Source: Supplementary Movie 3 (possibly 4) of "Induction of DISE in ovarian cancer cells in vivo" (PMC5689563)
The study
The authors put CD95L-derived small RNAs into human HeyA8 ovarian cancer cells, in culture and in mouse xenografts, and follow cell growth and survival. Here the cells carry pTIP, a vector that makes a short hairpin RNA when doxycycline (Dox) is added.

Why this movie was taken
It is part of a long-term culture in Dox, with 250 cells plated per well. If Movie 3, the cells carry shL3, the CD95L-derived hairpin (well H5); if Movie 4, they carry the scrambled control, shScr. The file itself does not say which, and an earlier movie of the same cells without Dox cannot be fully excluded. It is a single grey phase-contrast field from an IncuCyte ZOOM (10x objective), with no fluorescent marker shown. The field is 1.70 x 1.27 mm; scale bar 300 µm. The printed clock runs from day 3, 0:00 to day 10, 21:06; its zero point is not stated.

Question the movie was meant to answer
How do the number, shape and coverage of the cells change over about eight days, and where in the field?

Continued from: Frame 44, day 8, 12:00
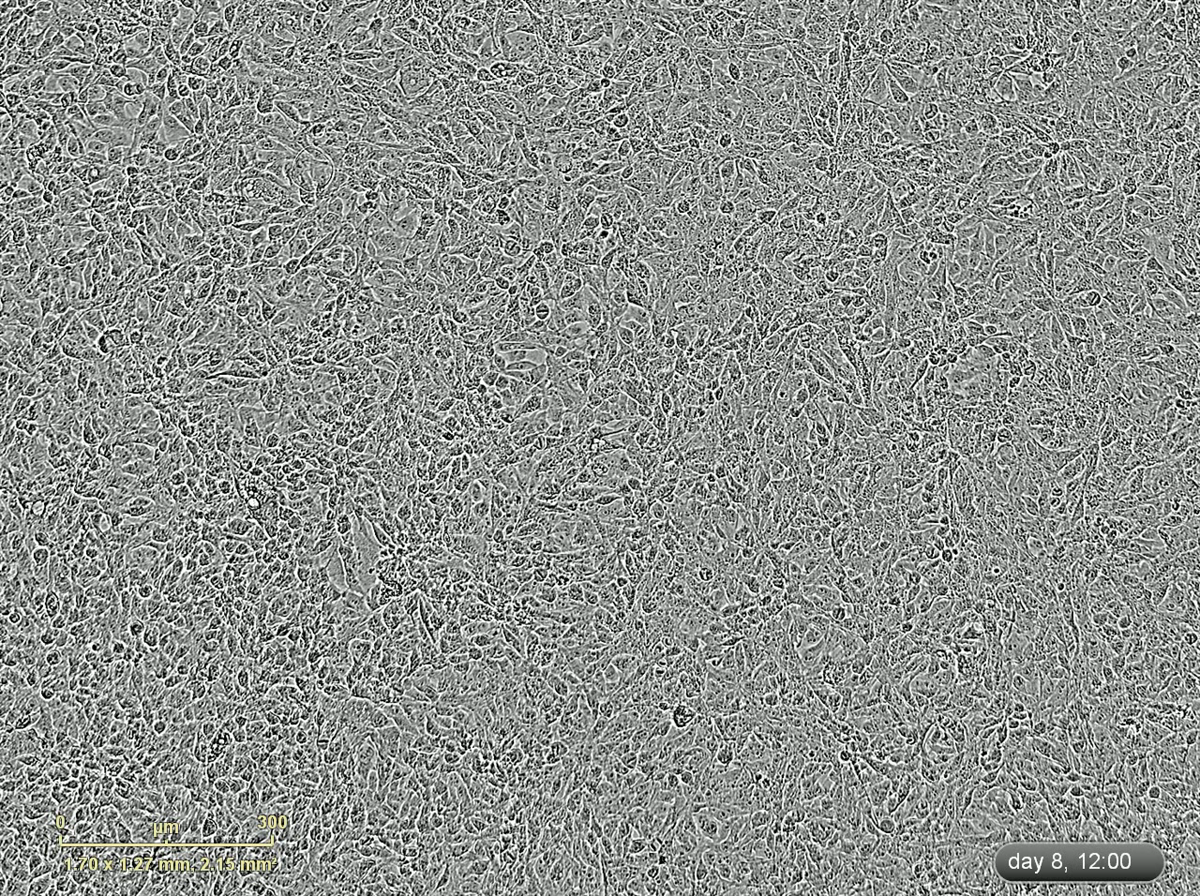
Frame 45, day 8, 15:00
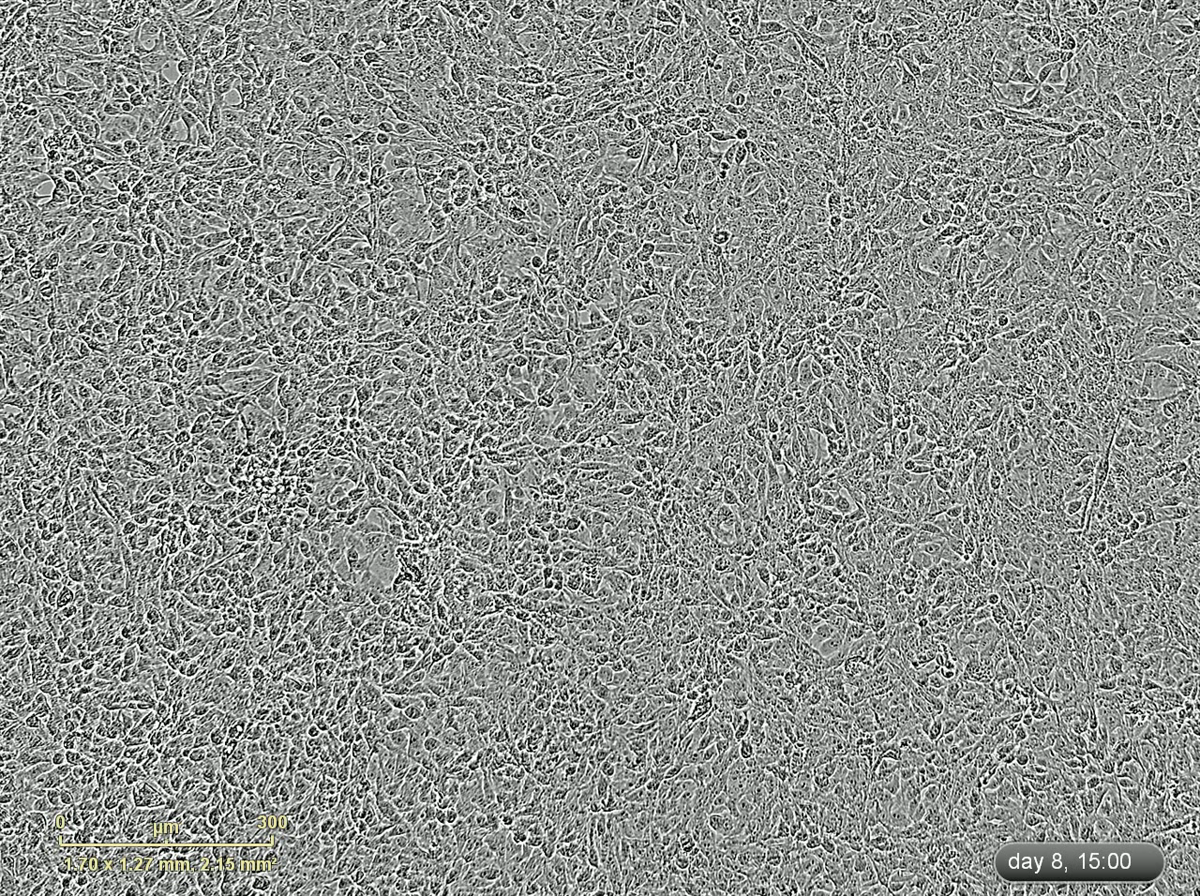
The vacuole-rich cell left of centre is lost from view in this interval. At the same site relative to the dark clump, its single large refractile sphere has given way to a crowded cluster of small refractile beads, roughly 65 to 80 µm across, within a broader granular zone. Small cells were already crowding just above it at 9:00 and 12:00, so they may have heaped over it as loosely attached, rounded bodies. Blebbing and fragmentation of a dying cell could also produce the beads within three hours, and this frame does not decide between them.

The smooth patch below it becomes broader, and its dividing border is no longer distinct. Cell-like texture now occupies its left side while the right stays featureless, so a thin cell may be spreading, or neighbours may be entering a small gap. The dark clump beside it persists.

Surrounding cells remain confluent right up to the beaded cluster, so whatever happens there stays local, without evidence of spreading or population-wide hairpin toxicity.

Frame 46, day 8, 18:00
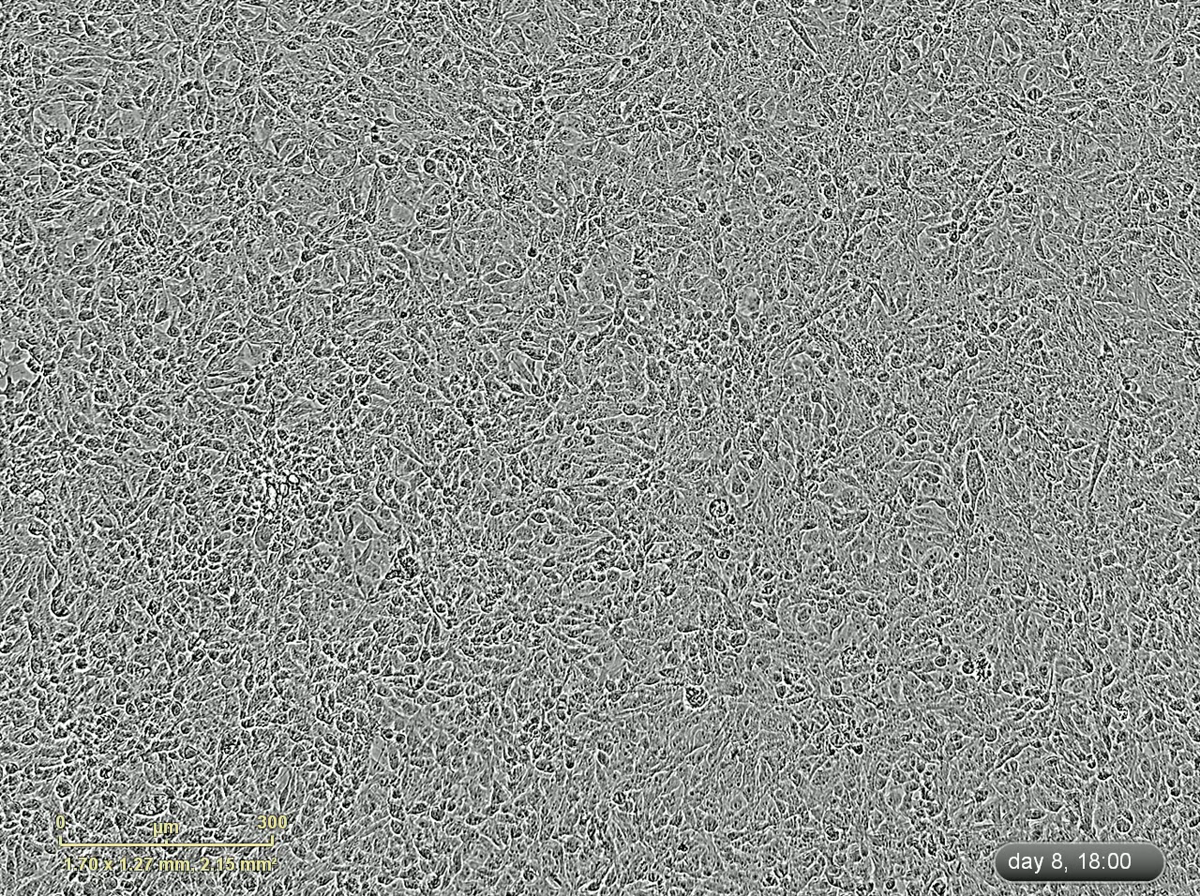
The beaded cluster left of centre changes quickly: its many small refractile beads have become fewer, larger and more irregular ones at nearly the same site, and a smooth oval body now lies against its lower side. Swelling vacuoles in a living cell, blebs merging as membranes fail, or loosely heaped cells could all look like this, and focus could exaggerate the change. Neighbours lie close around it, several pointing toward it, and no bare hole opens, so neither a death nor its clearance can be seen.

The smooth patch below it has nearly filled with cell texture, and the clump beside it has shrunk. Neighbours entering a small gap now looks more likely than a thin cell spreading. Several sharp-edged patches at upper left and near the right edge also close, while one about 50 µm across opens at the left edge, so the confluent sheet is still mobile.

A circular cell outline about 70 µm across at upper left persists, perhaps a giant cell. A long, vacuole-rich spindle becomes distinct at right of centre, a possible second stressed cell. Damage remains local, without population-wide loss.

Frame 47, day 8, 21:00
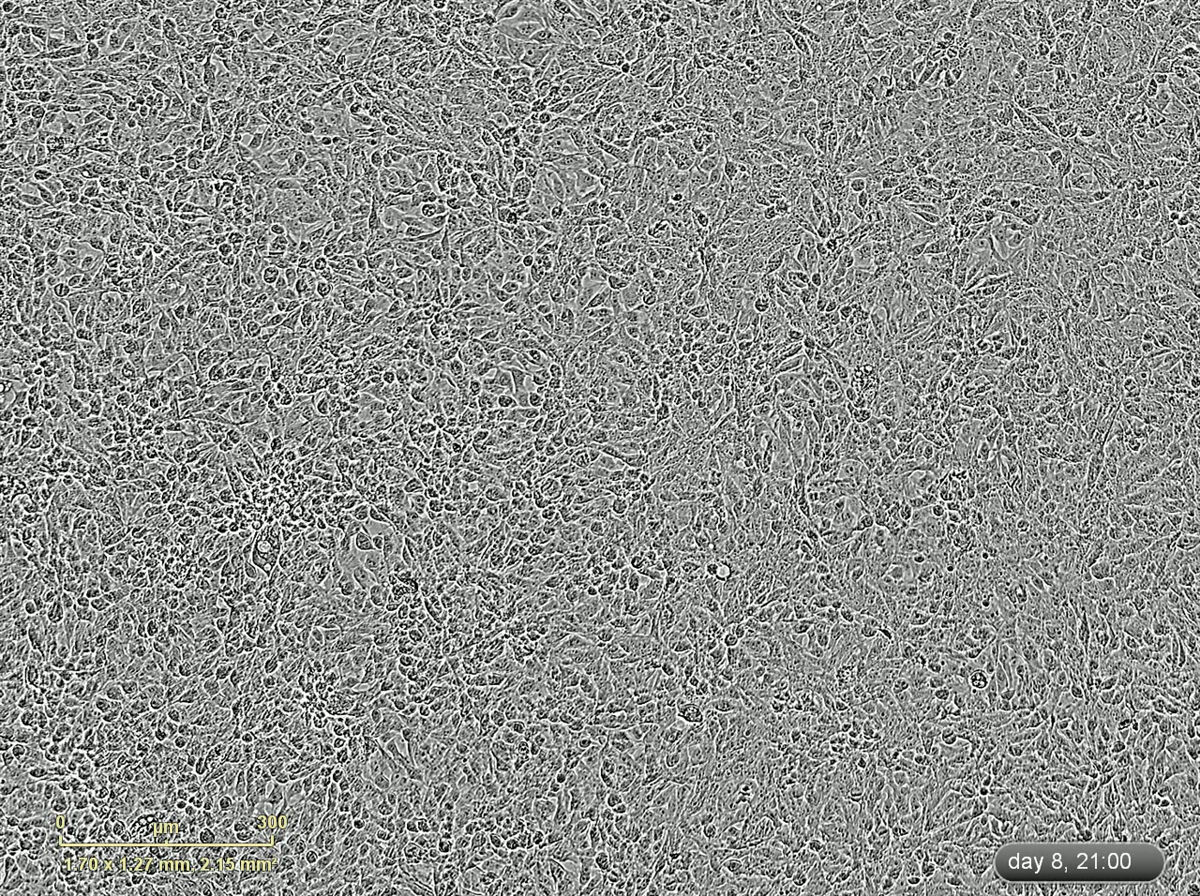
The vacuole-rich cell left of centre may have survived beneath the beads. A sharply bordered, tapered cell about 40 by 80 µm, holding a sphere close to 20 µm and smaller vacuoles, now stands just below the bead cluster, where a smooth oval body lay at 18:00. It could be the original cell, retracted and intact, or a neighbour swelling with vacuoles, perhaps after taking up debris. The bright beads have become a rosette, about 100 µm across, of small, less refractile round bodies, either cell fragments or small cells crowding over the site.

The smooth patch nearby is again sharp-edged around a few cells, and its dark clump persists, so it had not closed steadily. Other small patches appear above the centre, while the left-edge one shrinks. Neighbours are probably retracting and re-spreading.

Round cells with a central bar at upper left fit metaphase, so division continues. The vacuole-rich spindle right of centre is no longer distinct, its fate unknown. No widespread loss is visible.

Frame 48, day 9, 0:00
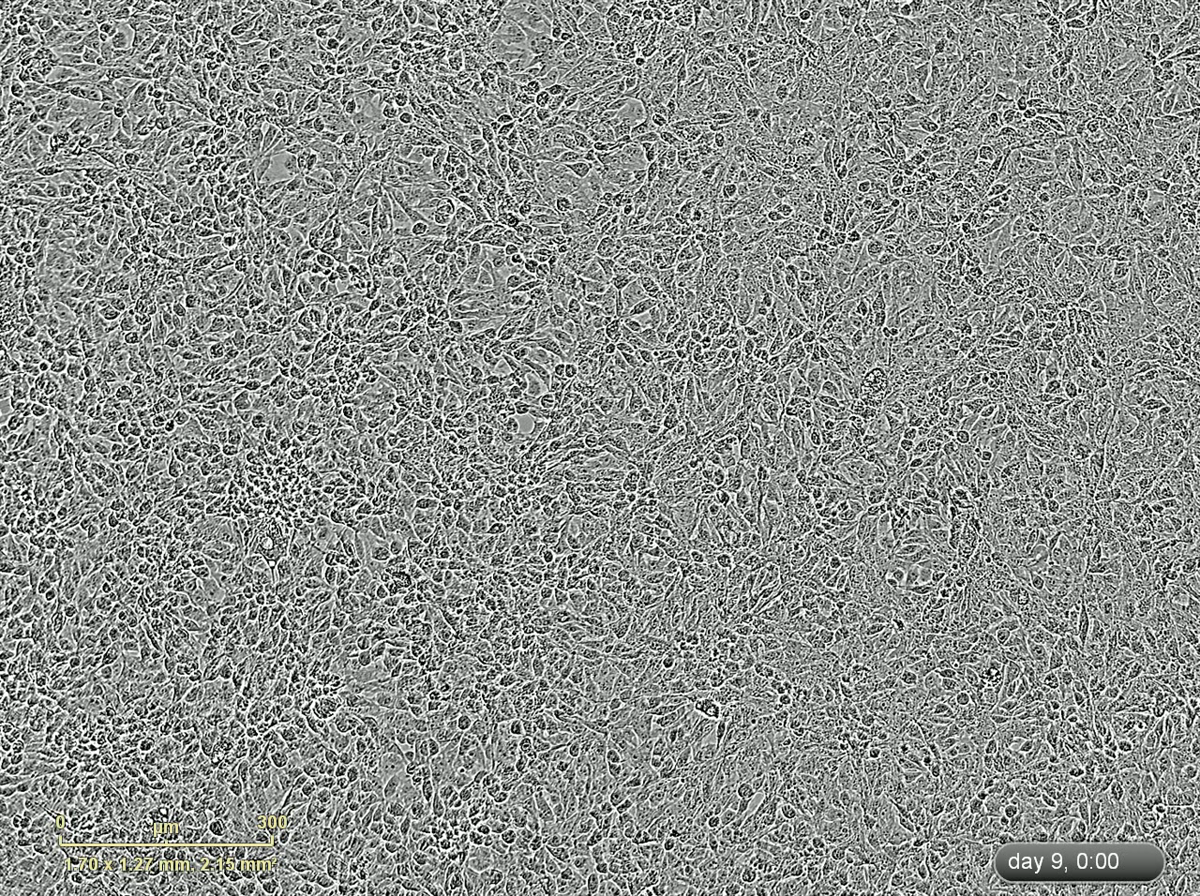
The vacuole-rich cell left of centre survives this interval, at least structurally: it keeps its sphere of nearly 20 µm and a second bright vacuole at its lower tip, so it is very probably the cell seen at 21:00. Its smooth outline has become granular, with many small vacuoles, and its lower end is drawn into a thin tail. That could be worsening stress or a retracting cell staying anchored.

The rosette above it is denser and broader, well over 100 µm across, when debris from one cell would be expected to disperse. Similar, smaller clusters of tight round bodies lie up and to its right and at lower left. I now lean toward small cells heaping up in crowded spots, although fragments may be mixed in.

The smooth patch nearby has largely filled with cells again beside its persistent clump, while a sharp-edged hole about 35 µm wide opens near the centre. Right of centre, a frothy oval cell becomes distinct, probably another stressed cell. The sheet otherwise stays confluent, without widespread loss.

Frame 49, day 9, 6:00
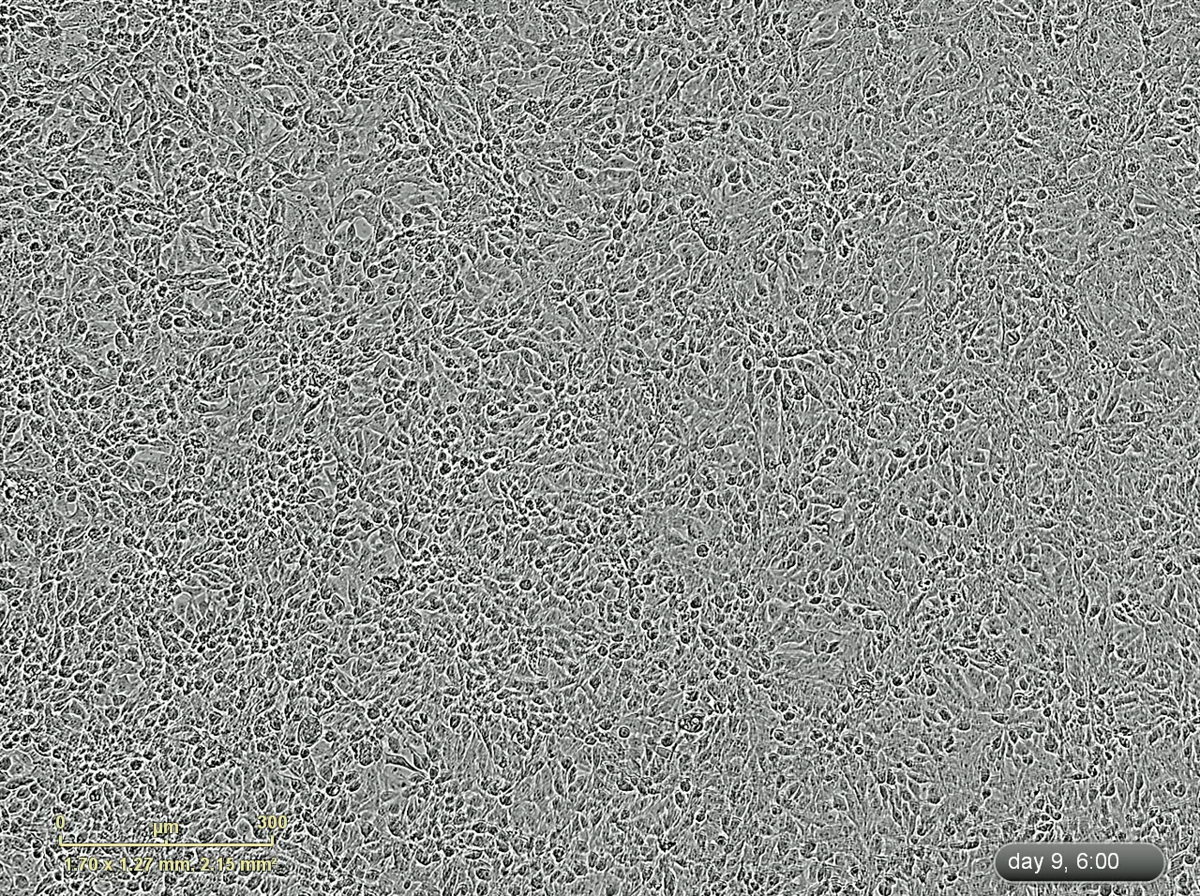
The sheet stays confluent and keeps rearranging. Over six hours small, rounded cells become more evident through the centre-left, while the densest heaps at lower left loosen slightly. Ongoing division and cell movement could both redistribute the crowding, though focus limits any count.

The vacuole-rich cell left of centre is no longer recognisable. Ordinary small cells occupy its site, with neither a bare hole nor obvious debris, so it may have died and detached, been overgrown, or re-spread after losing its vacuoles. The rosette above it has opened into separate round and spindle cells around small smooth areas, which supports temporary heaping of cells over fragments of one dead cell.

The dark clump nearby stays in place, and the hole near the centre has closed. Right of centre, the frothy cell persists but is fainter. At lower left, a granular oval cell about 45 µm long stands out, perhaps enlarged or retracting. A granular, bright-beaded clump at the left edge is probably another local death. Damage still does not spread into widespread loss.

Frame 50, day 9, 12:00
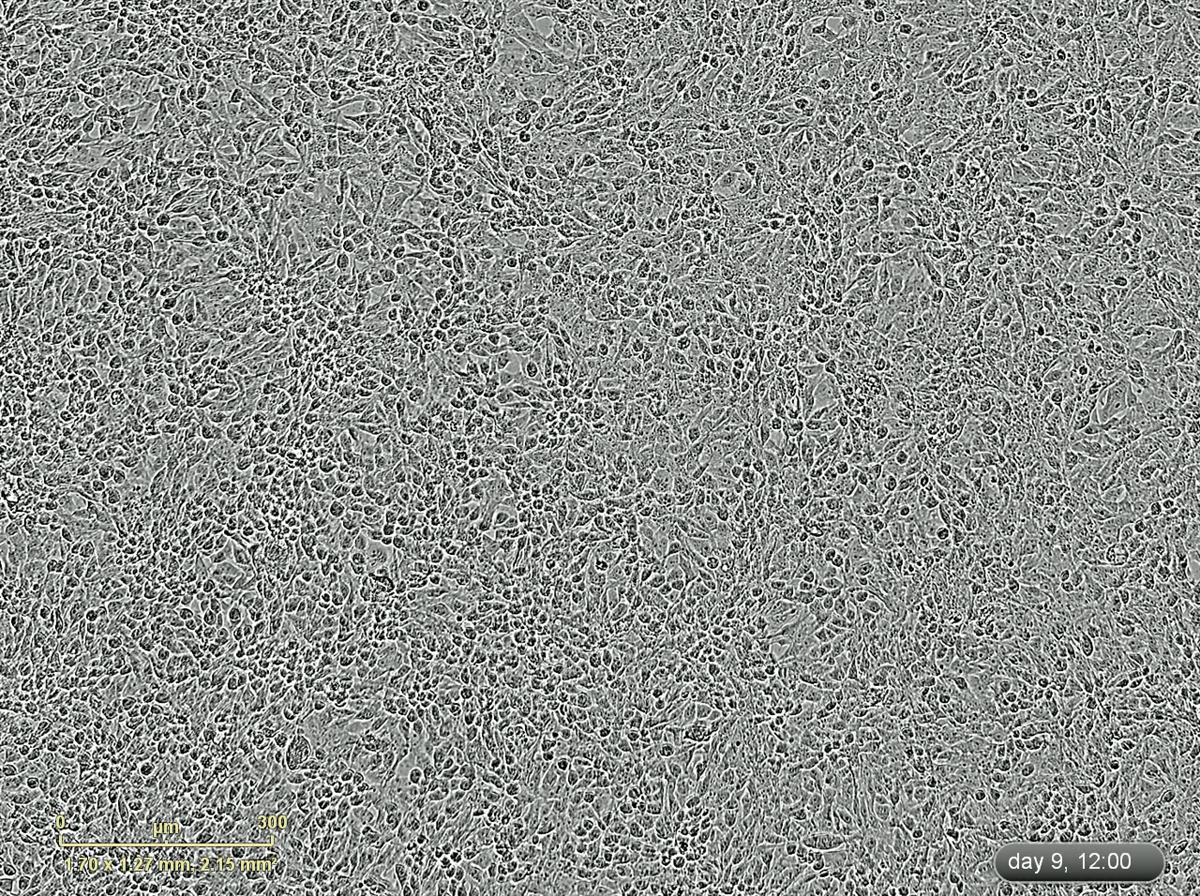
The sheet stays confluent while its cells keep redistributing, with dense groups and thinly covered patches forming side by side. At lower left, small round cells remain tightly packed, but a smooth, sharp-edged area roughly 140 µm across has opened beside the granular oval cell, where only smaller smooth patches lay before. Neighbours have probably pulled back to expose bare surface or a very thin giant cell. Similar patches become clearer toward the right edge, so local retraction or spreading is not confined to one spot.

The oval cell keeps its sharp outline and granular interior, about 50 µm long, and seems to have shifted some tens of micrometres. That favours an intact, enlarged cell over rapid breakdown. The dark clump above it has barely moved, as expected of stuck debris. The beaded clump at the left edge also persists, and a new bright bead in the crowded centre-left could be a dying or rounded cell. The frothy cell right of centre is no longer distinct. These changes remain local, without population-wide loss.

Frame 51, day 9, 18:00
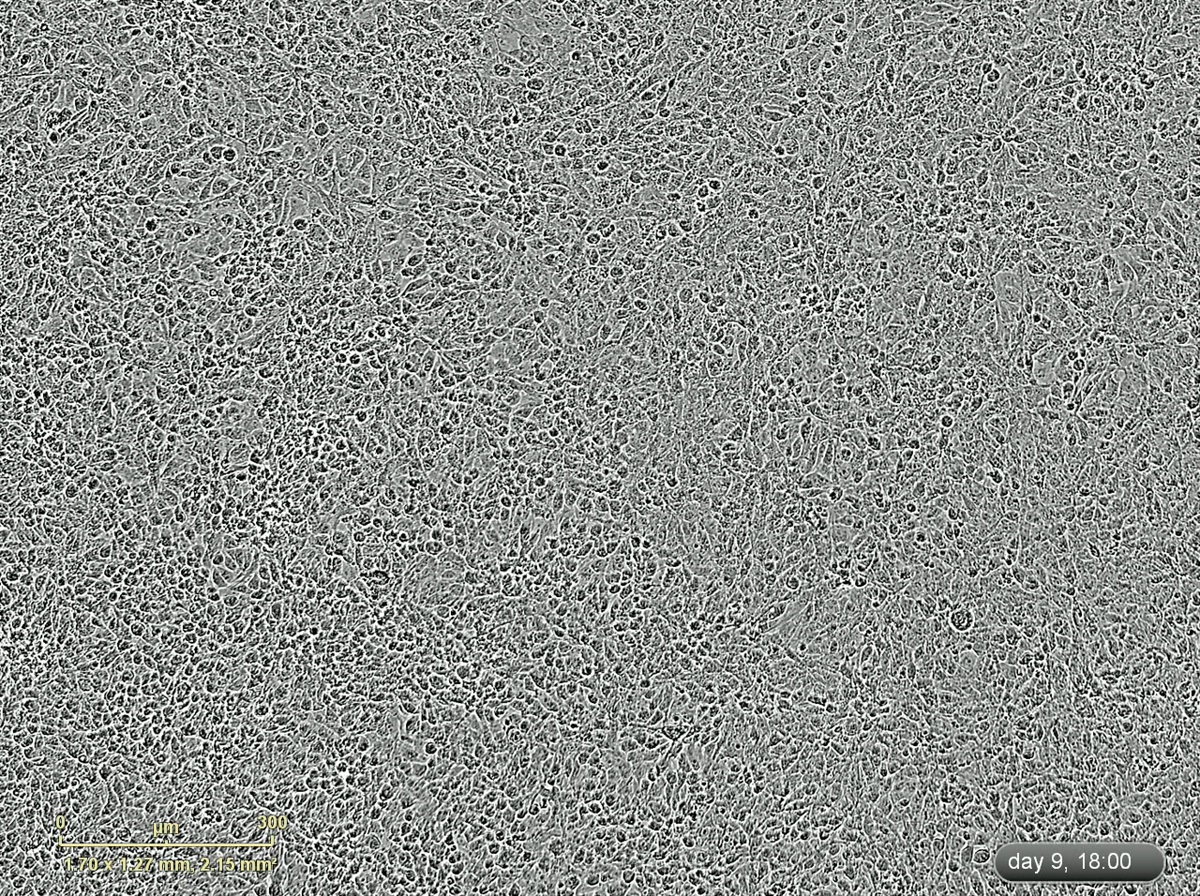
The sheet packs tighter over these six hours, most clearly at lower left, where small, rounded cells now crowd almost continuously and single outlines are harder to separate. The smooth area of about 140 µm there has mostly filled with cell texture, leaving only small patches. Neighbours probably re-spread or moved over it, so it was a passing rearrangement rather than the start of lasting loss. Continued division may add to the packing, but overlap and focus prevent a count.

The granular oval cell beside that area is no longer recognisable: it may have flattened, been covered or detached. In the centre-left, a cluster of small round bodies has become brightly refractile, which fits cells heaping up and loosening from the surface, or dying. The dark clump nearby stays put.

Toward the lower right, a round cell about 35 µm across now stands out, perhaps a giant cell rounding for mitosis or detaching. Smooth patches persist near the right edge, but no broad clearing appears.

